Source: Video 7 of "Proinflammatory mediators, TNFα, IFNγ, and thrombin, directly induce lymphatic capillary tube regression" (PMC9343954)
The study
The authors grow human dermal lymphatic endothelial cells (LECs) as tube networks in serum-free 3D collagen or fibrin gels with five growth factors, then test the effects of proinflammatory mediators and drug mixtures.

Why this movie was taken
It is one of a set comparing treatments. According to the legend, LECs in collagen were filmed from 48 to 72 h of culture with TNFα (10 ng/ml), IFNγ (10 ng/ml) and thrombin (1 µg/ml), plus the mixture FISTchSB: forskolin and IBMX (raise cyclic AMP), SB239063 (p38 inhibitor), TCS HDAC6 20b (HDAC6 inhibitor) and SB415286 (GSK3β inhibitor). Single panel, unlabelled greyscale transmitted light, no fluorescent marker; 10x objective. Images were taken every 10 min and shown at 12 frames/s; file frames may not match this one to one. No clock or scale bar is visible in the frames supplied.

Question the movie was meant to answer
What happens to the LEC tube network over these 24 h under this treatment?

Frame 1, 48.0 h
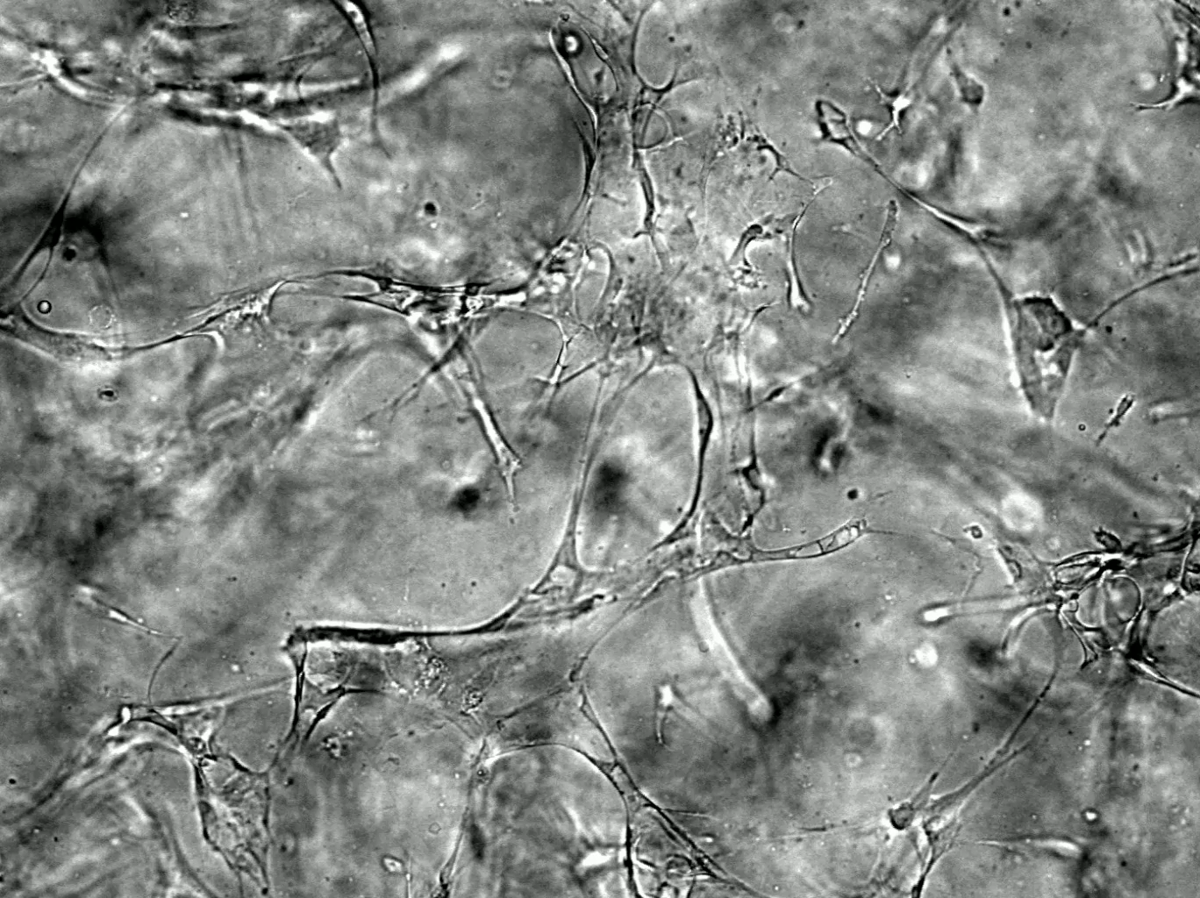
Lymphatic endothelial cells have built a branched, three-dimensional network here, with multicellular cords running through the gel (collagen, if the legend is right) and other branches lying out of the focal plane. Each cord depends on a balance: integrins grip the matrix, VE-cadherin junctions hold neighbours together, actomyosin pulls, and microtubules support the long processes. The network looks connected and under tension at 48 h, since the cords bow smoothly between junctions and frame open, arched gaps, and thin sheets of spread cells web some of the branch points. Blind, tapered ends with fine processes reach into the gel and could be either sprouting or retracting; one frame cannot say. Some cells are spindly and isolated, and a few small round bodies may be dead cells or debris. Paired edges along some branches suggest tubes, but without a marker I cannot confirm lumens.

The test is whether this architecture survives inflammation. In other endothelia, thrombin drives RhoA-dependent contraction, while TNFα and IFNγ loosen junctions and can harm cells. The mixture should oppose this: cyclic AMP strengthens junctions and relaxes contraction, p38 inhibition dampens stress signalling, and HDAC6 and GSK3β inhibition probably stabilise microtubules. Protection would appear as persisting cords, and failure as retraction, breaks and rounding.

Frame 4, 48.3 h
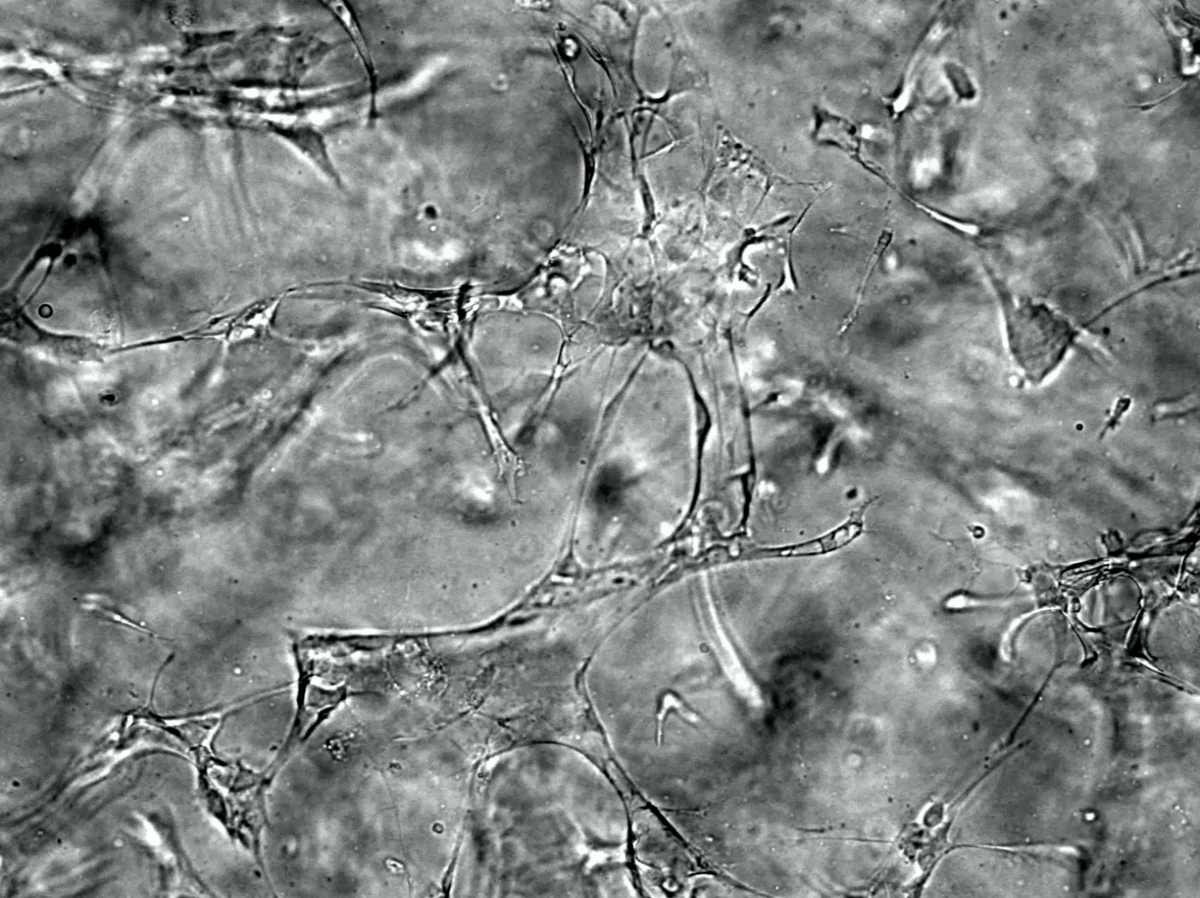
The main network holds its connections over this first stretch, while individual cells at its edges pull in. The long cords, the arch around the central gap and the blind branches all keep their places, so their junctions and matrix grip have not failed under the inflammatory load.

The clearest shape change is in the broad cell on the isolated strand to the right of the network: its tapered free end shortens early and the body becomes a compact triangle. Below it, a branched cell gathers its body into a rounder mass while keeping thin arms, and the web of spread cells at the lower left narrows. This suggests actomyosin pulling in lamellae faster than adhesions are renewed, possibly thrombin acting through RhoA, although ordinary motility would look the same. The central sprout keeps its fine tip processes. The blind branch to the right of the loop, however, no longer shows the long leading thread that reached toward the right-hand network, with only a remnant near its far end; a focus shift at the first step makes retraction uncertain. It is too early to judge protection.

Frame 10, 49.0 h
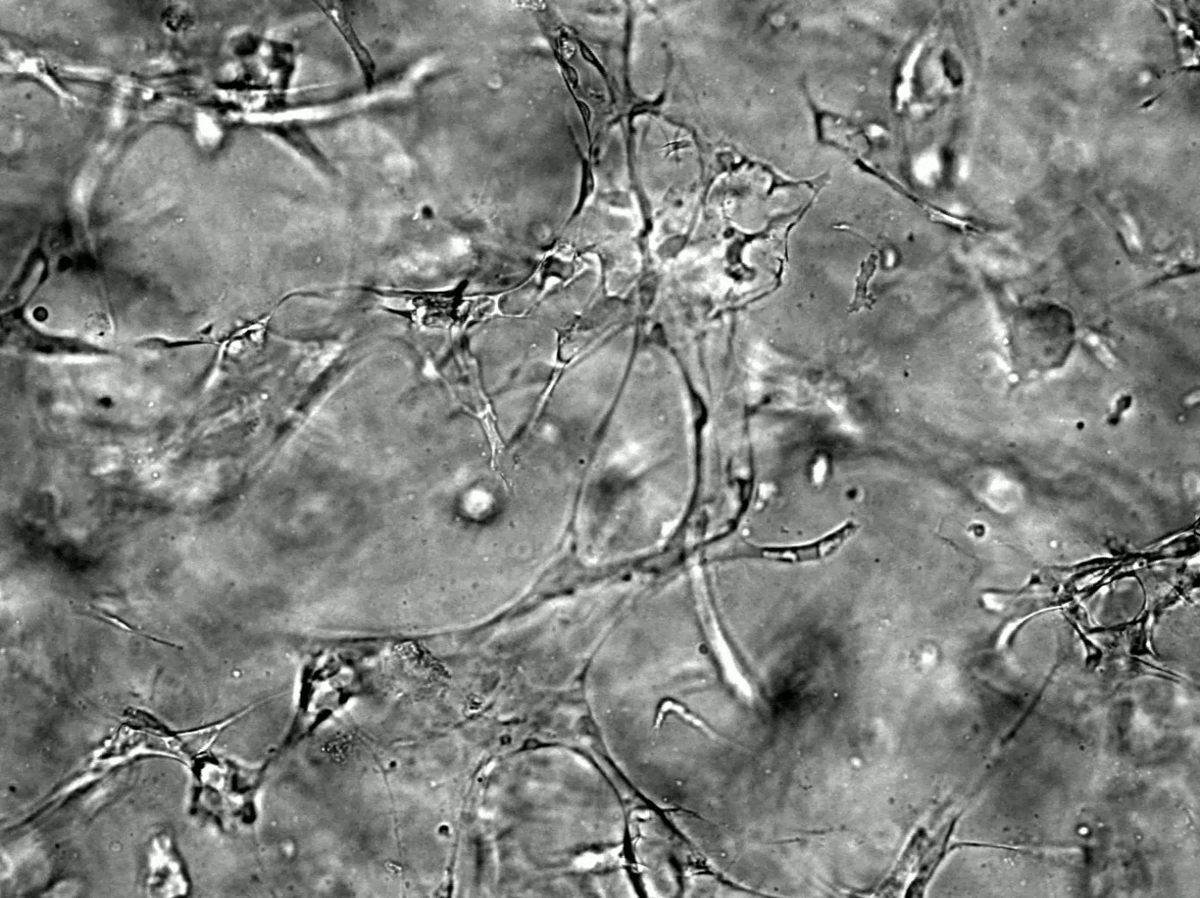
The network is starting to fail at its weakest links: cells are shortening and rounding faster than junctions and matrix adhesions can hold, although the central loop and blind branches persist. The long left cord thins to a thread and then parts late in the interval, leaving tapered ends on either side. That sequence suggests contraction overcoming a narrow cell-cell contact, though a slight focus change could exaggerate the gap.

Cells elsewhere gather in. A spread cell on the upper left cord collapses into a lobed clump over about 40 minutes, passing through a squarer, half-contracted shape, the triangular cell to the right rounds further, and the isolated spindle cell becomes compact. The upper central sheet draws into thick rims around clearer gaps, and the lower-left webs condense into knots. Such widespread rounding fits thrombin-RhoA contractility, perhaps with cytokine injury; blebbing or early death is possible but unproven. The lower-right branched cell, however, lengthens again, so not every contraction is terminal. Any protection from the mixture looks incomplete so far.

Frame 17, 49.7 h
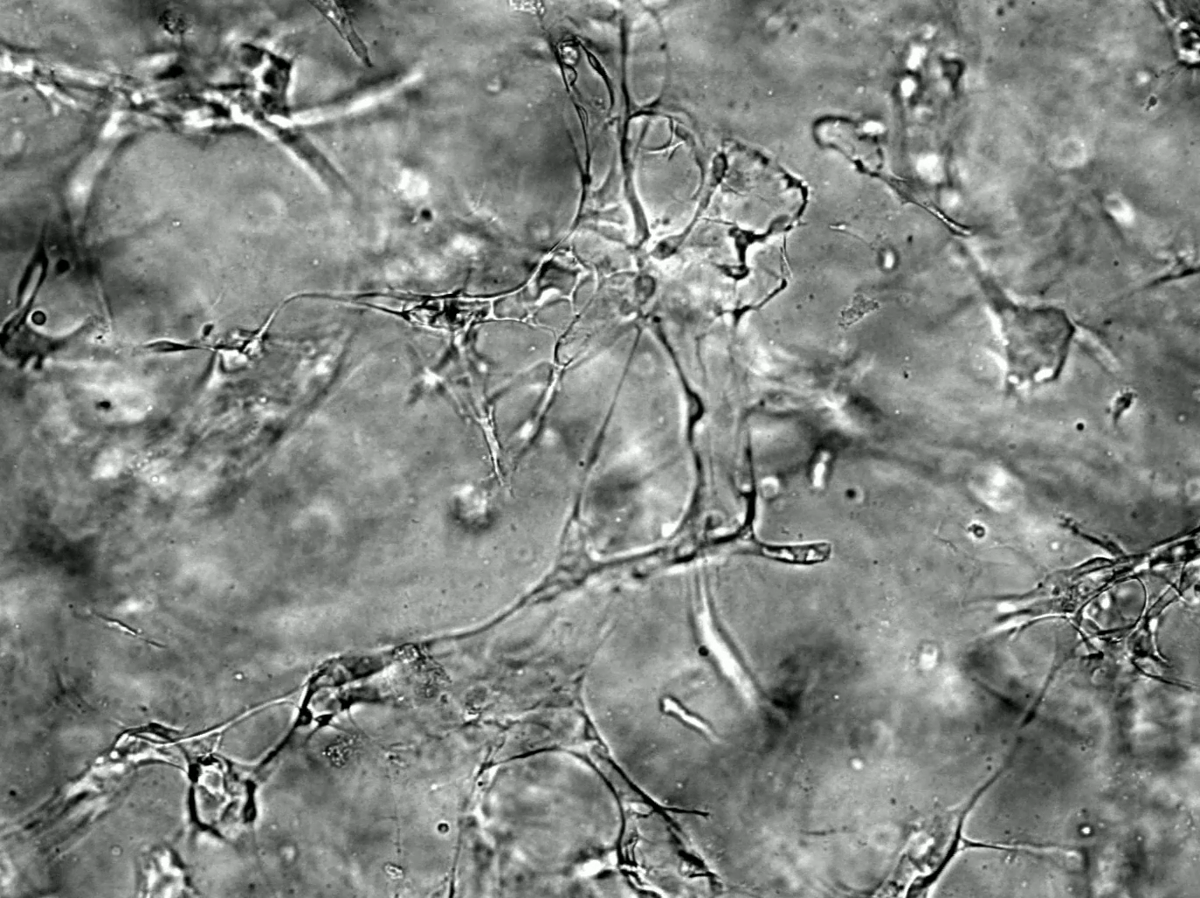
The network is now remodelling as well as failing: some cells lose their hold while others lengthen and re-link. The left cord has not rejoined. The cell on its far side draws its dark foot back, so the gap widens, which supports a true break over a focus artefact.

Below the central loop, the main cord's thin leftward thread disappears by about 49.3 h. The clumped cell beneath stretches along the cord, making a continuous path into the lower-left cells. That probably means fresh adhesion or a junction under tension, though overlap in depth could mimic contact.

The upper central sheet pulls in its pointed corners late, leaving a smoother, thick-rimmed ring, and the blind branch on the right shortens to a blunt tip. Both fit contractile withdrawal of weakly anchored edges. Yet a spur from the upper-left cord extends, so the earlier clumping was not uniformly terminal. Motility persists, perhaps helped by the mixture, but without a control this cannot be assigned.

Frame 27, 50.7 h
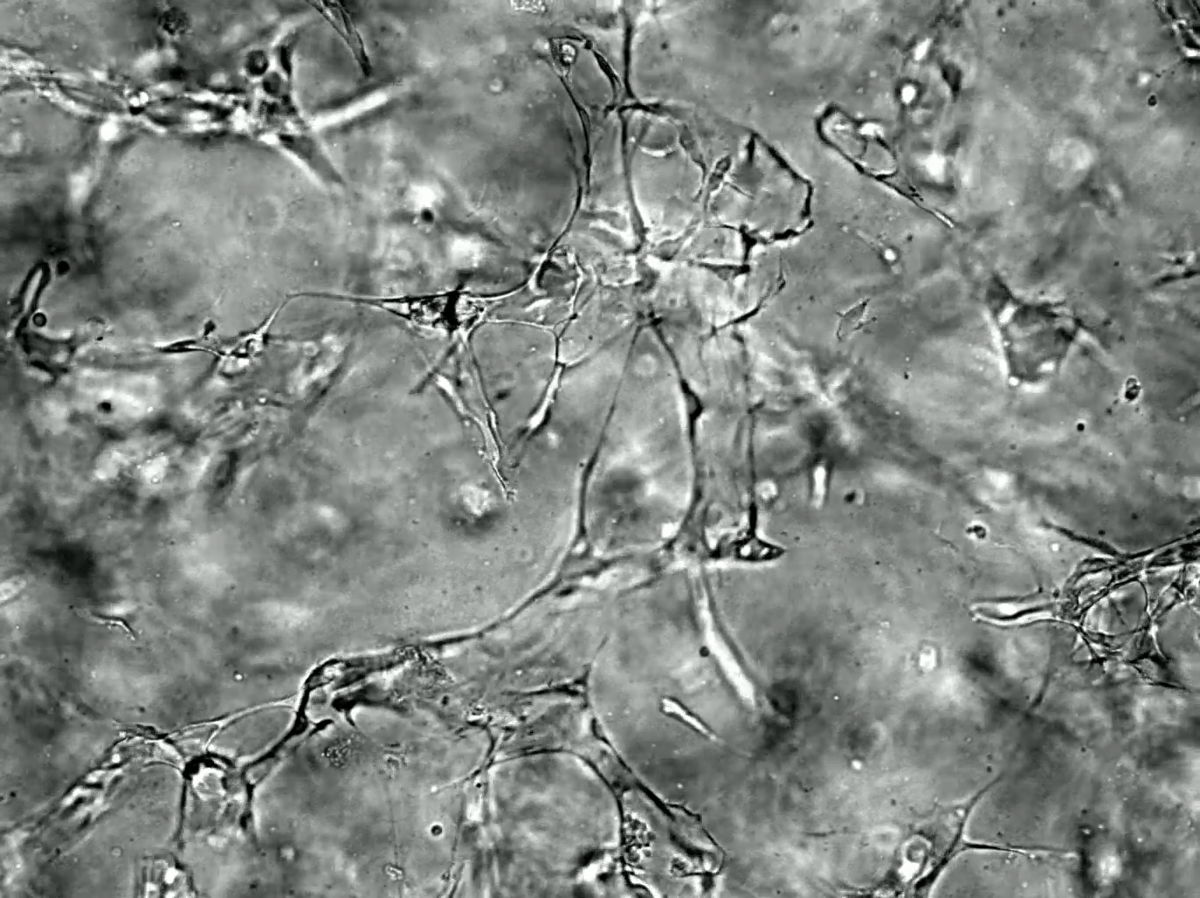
The network is losing its side arms and the partitions between its gaps faster than its main cords, so withdrawal now outweighs re-linking. The blind branch beside the central loop shortens steadily until about 50.4 h, then slows as it condenses into a dark stub on its supporting cord. That gradual pace looks more like contraction with adhesion turnover than a sudden snap.

In the upper sheet, the wall between two gaps thins to strands, leaving a larger opening under one arched rim; the edge is probably carrying tension from the cells around it. To the right, the triangular cell withdraws its upper arm and separates from the spindle cell. The thread joining the right network to the lower-right cell fades, though focus could contribute.

Two dark, round bodies sit on the upper-left clump, possibly blebs or dying cells. Yet the central loop endures, its left strand thickens, and a lower central cell broadens its leading end, so adhesion and protrusion persist in places.

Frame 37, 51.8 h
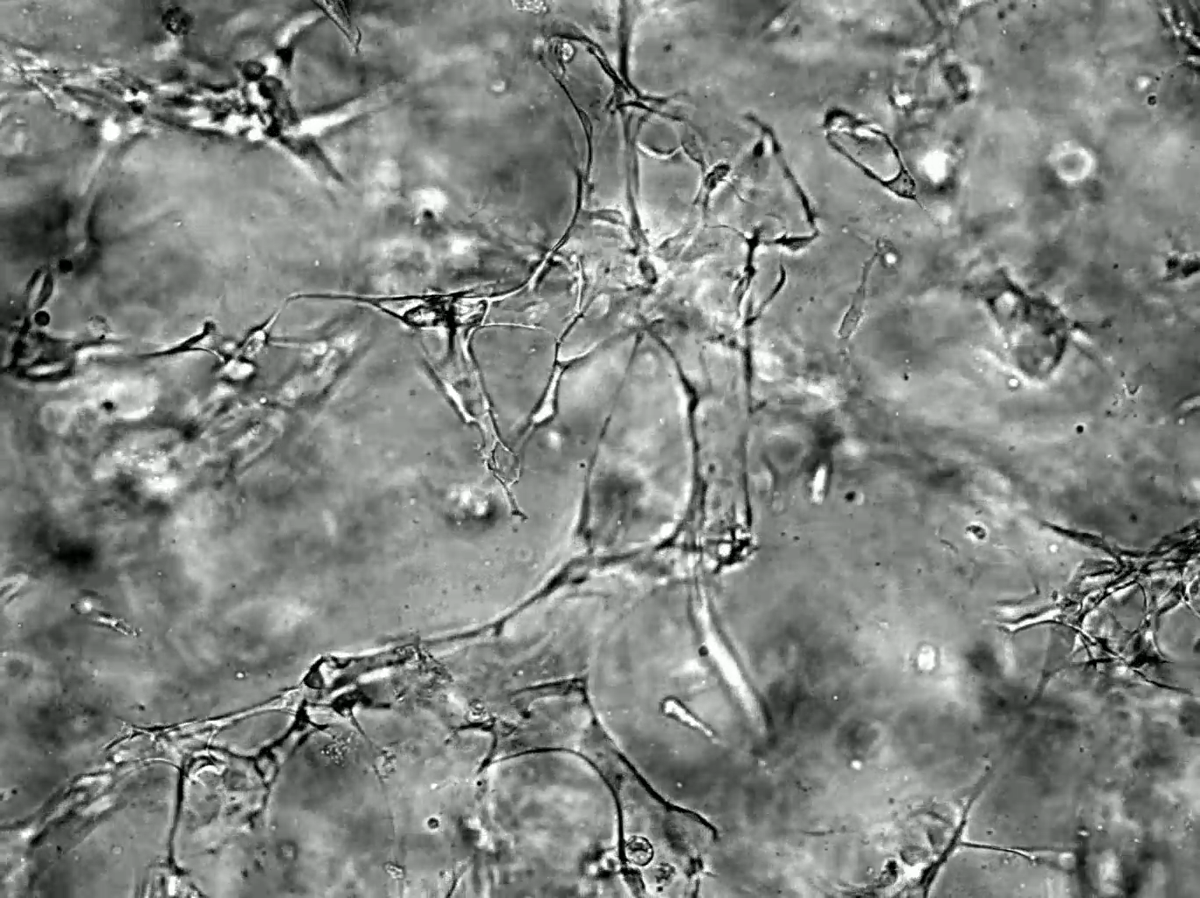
The network keeps its main cords but loses more of the thin cell edges that closed its gaps. The arched rim over the upper opening gives way around 51.3–51.5 h, leaving an angular strand with a free end. Its cells were probably carrying tension through a narrow contact that finally failed, though the rim leaving focus could add to this.

Retraction runs at different speeds: the spindle cell keeps a tail that shortens by about 51.6 h, as expected when rear adhesions release under tension. The stub beside the loop condenses gradually into a compact knot. The lower central cell's broad end has collapsed to a thin thread beside a round, granular body, so that protrusion did not last; the body may be a dying cell.

Some cells still extend. The left cord, parted since 49.0 h, closes its gap: from about 51.3 h a faint strand from the far-left cell meets the tapered end opposite, probably renewed protrusion and contact, although the far side is out of focus. The central sprout lengthens its tip and appears to meet its neighbouring strand, while a small isolated cell elongates. Contractile withdrawal therefore dominates, but motility and re-linking continue.

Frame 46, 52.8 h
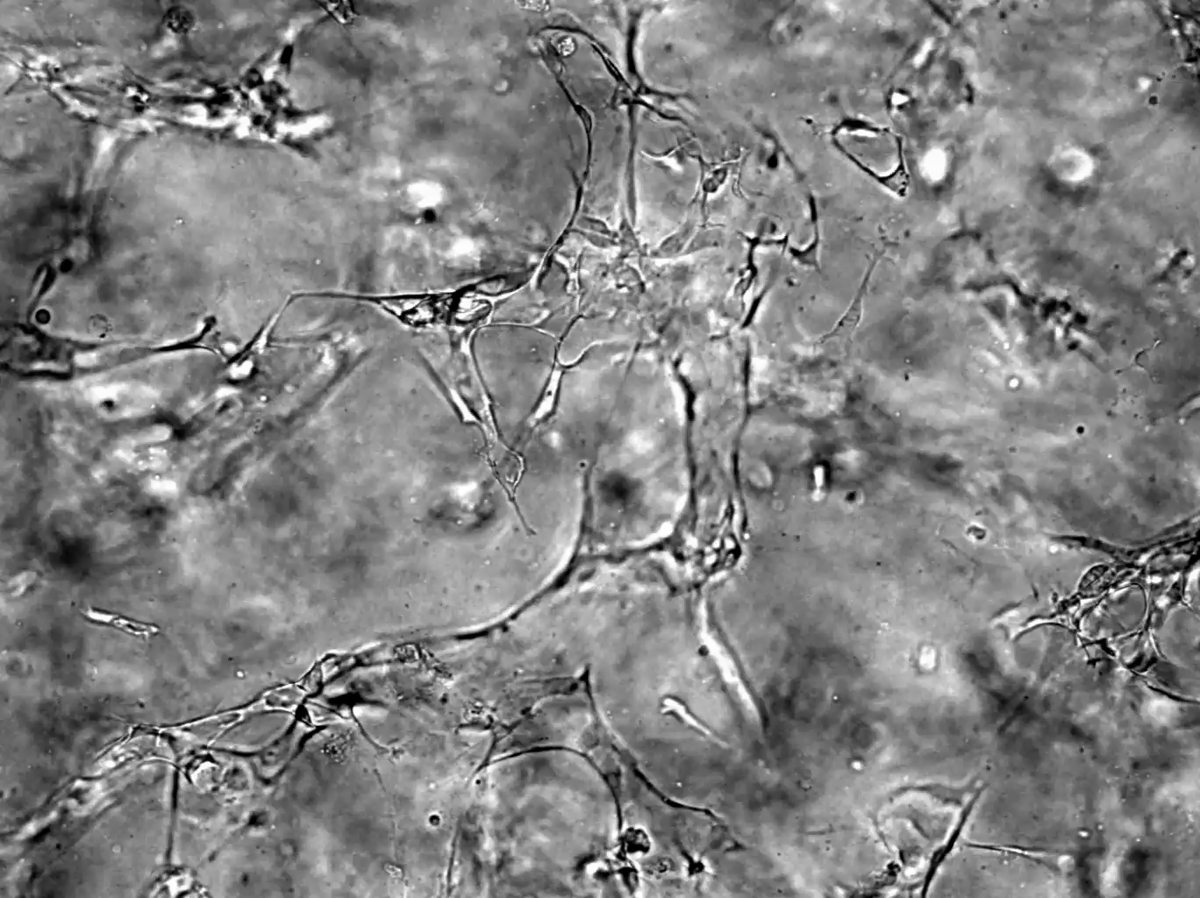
The network is now losing a main element: the central loop, which had held so far, opens at its apex. Its left strand thins from about 52.2 h, leaving a spike on the main cord and a faint thread above, while the thicker right strand ends bluntly short of the upper sheet. The cells' matrix grip lower down outlasts their contacts at the apex, so a junction or narrow process under tension probably failed there, though tilt out of focus could exaggerate the gap.

The upper ring breaks up too, leaving one cell with short, branching processes. The upper-left clump draws in two arms gradually over the hour, consistent with contraction and adhesion turnover. The granular body at the lower centre becomes a dark, lobed clump, making cell death more likely but not proven.

Repair-like behaviour continues: the central sprout lengthens slightly, and the far-left cell broadens along its cord, which appears continuous with the central network. The mixture has therefore not prevented fragmentation, yet many cells remain motile.

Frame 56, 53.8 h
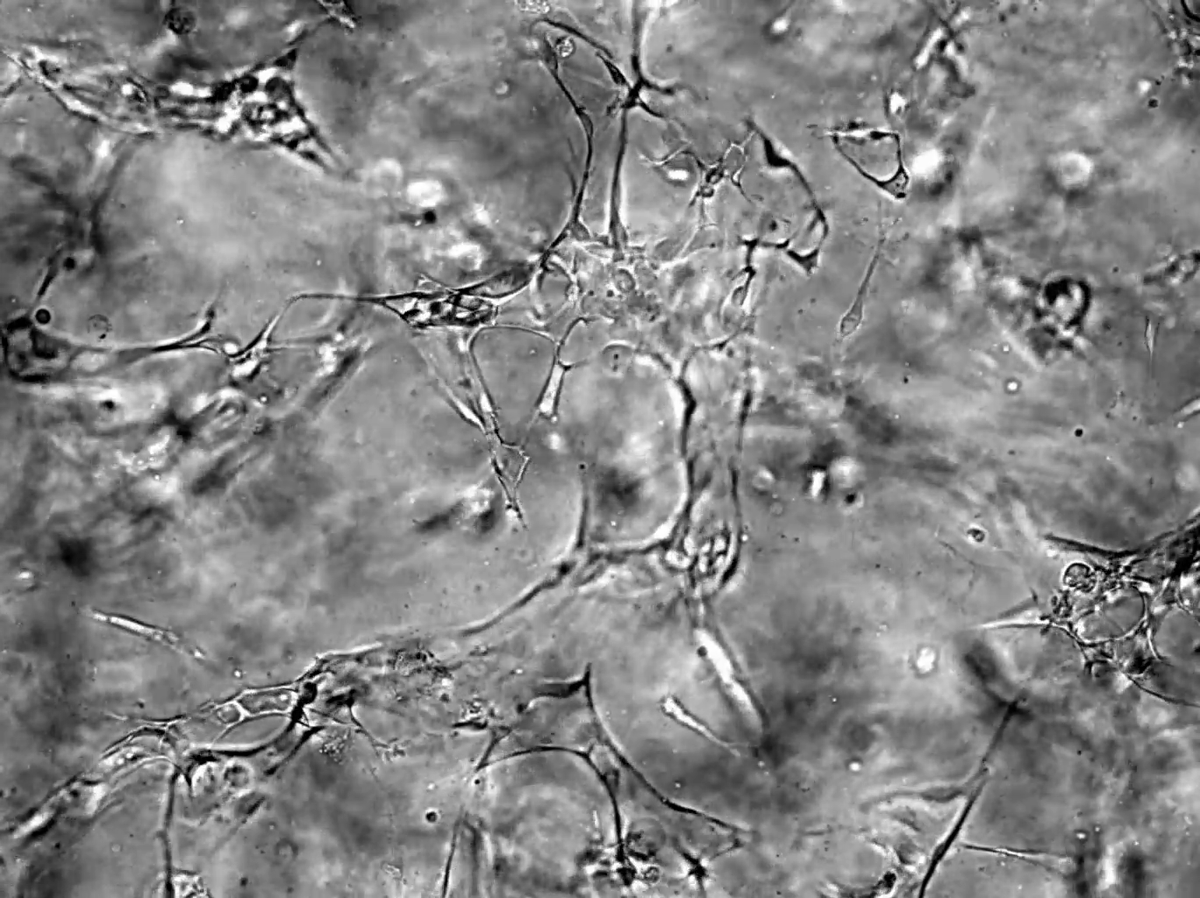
Retraction and repair now run side by side: the cells give up some contacts while the opened loop partly rebuilds. Its thick right strand ended bluntly, but from about 53.3 h it gains a forked top, with one arm curving over the gap and the other toward the neighbouring strand. That probably means renewed protrusion and contact, although tilt back into focus could contribute; the left spike stays detached.

The link between the central sprout and its neighbour proves temporary: the neighbouring cell draws its lower end back late, probably before a stable VE-cadherin junction had matured. The main cord also thins below the loop. To the right, an out-of-focus strand condenses gradually into a rounded mass, and the right-hand web reduces a forked arm to a single point, consistent with contraction.

Yet the lower-right cell spreads a broad, thin sheet sideways from its strand, furthest by about 53.5 h, the upper-left clump sends out a pointed foot, the small isolated cell becomes about half as long again, and the lower-right strand extends. Retained motility fits partial protection, but without a control I cannot credit the mixture.

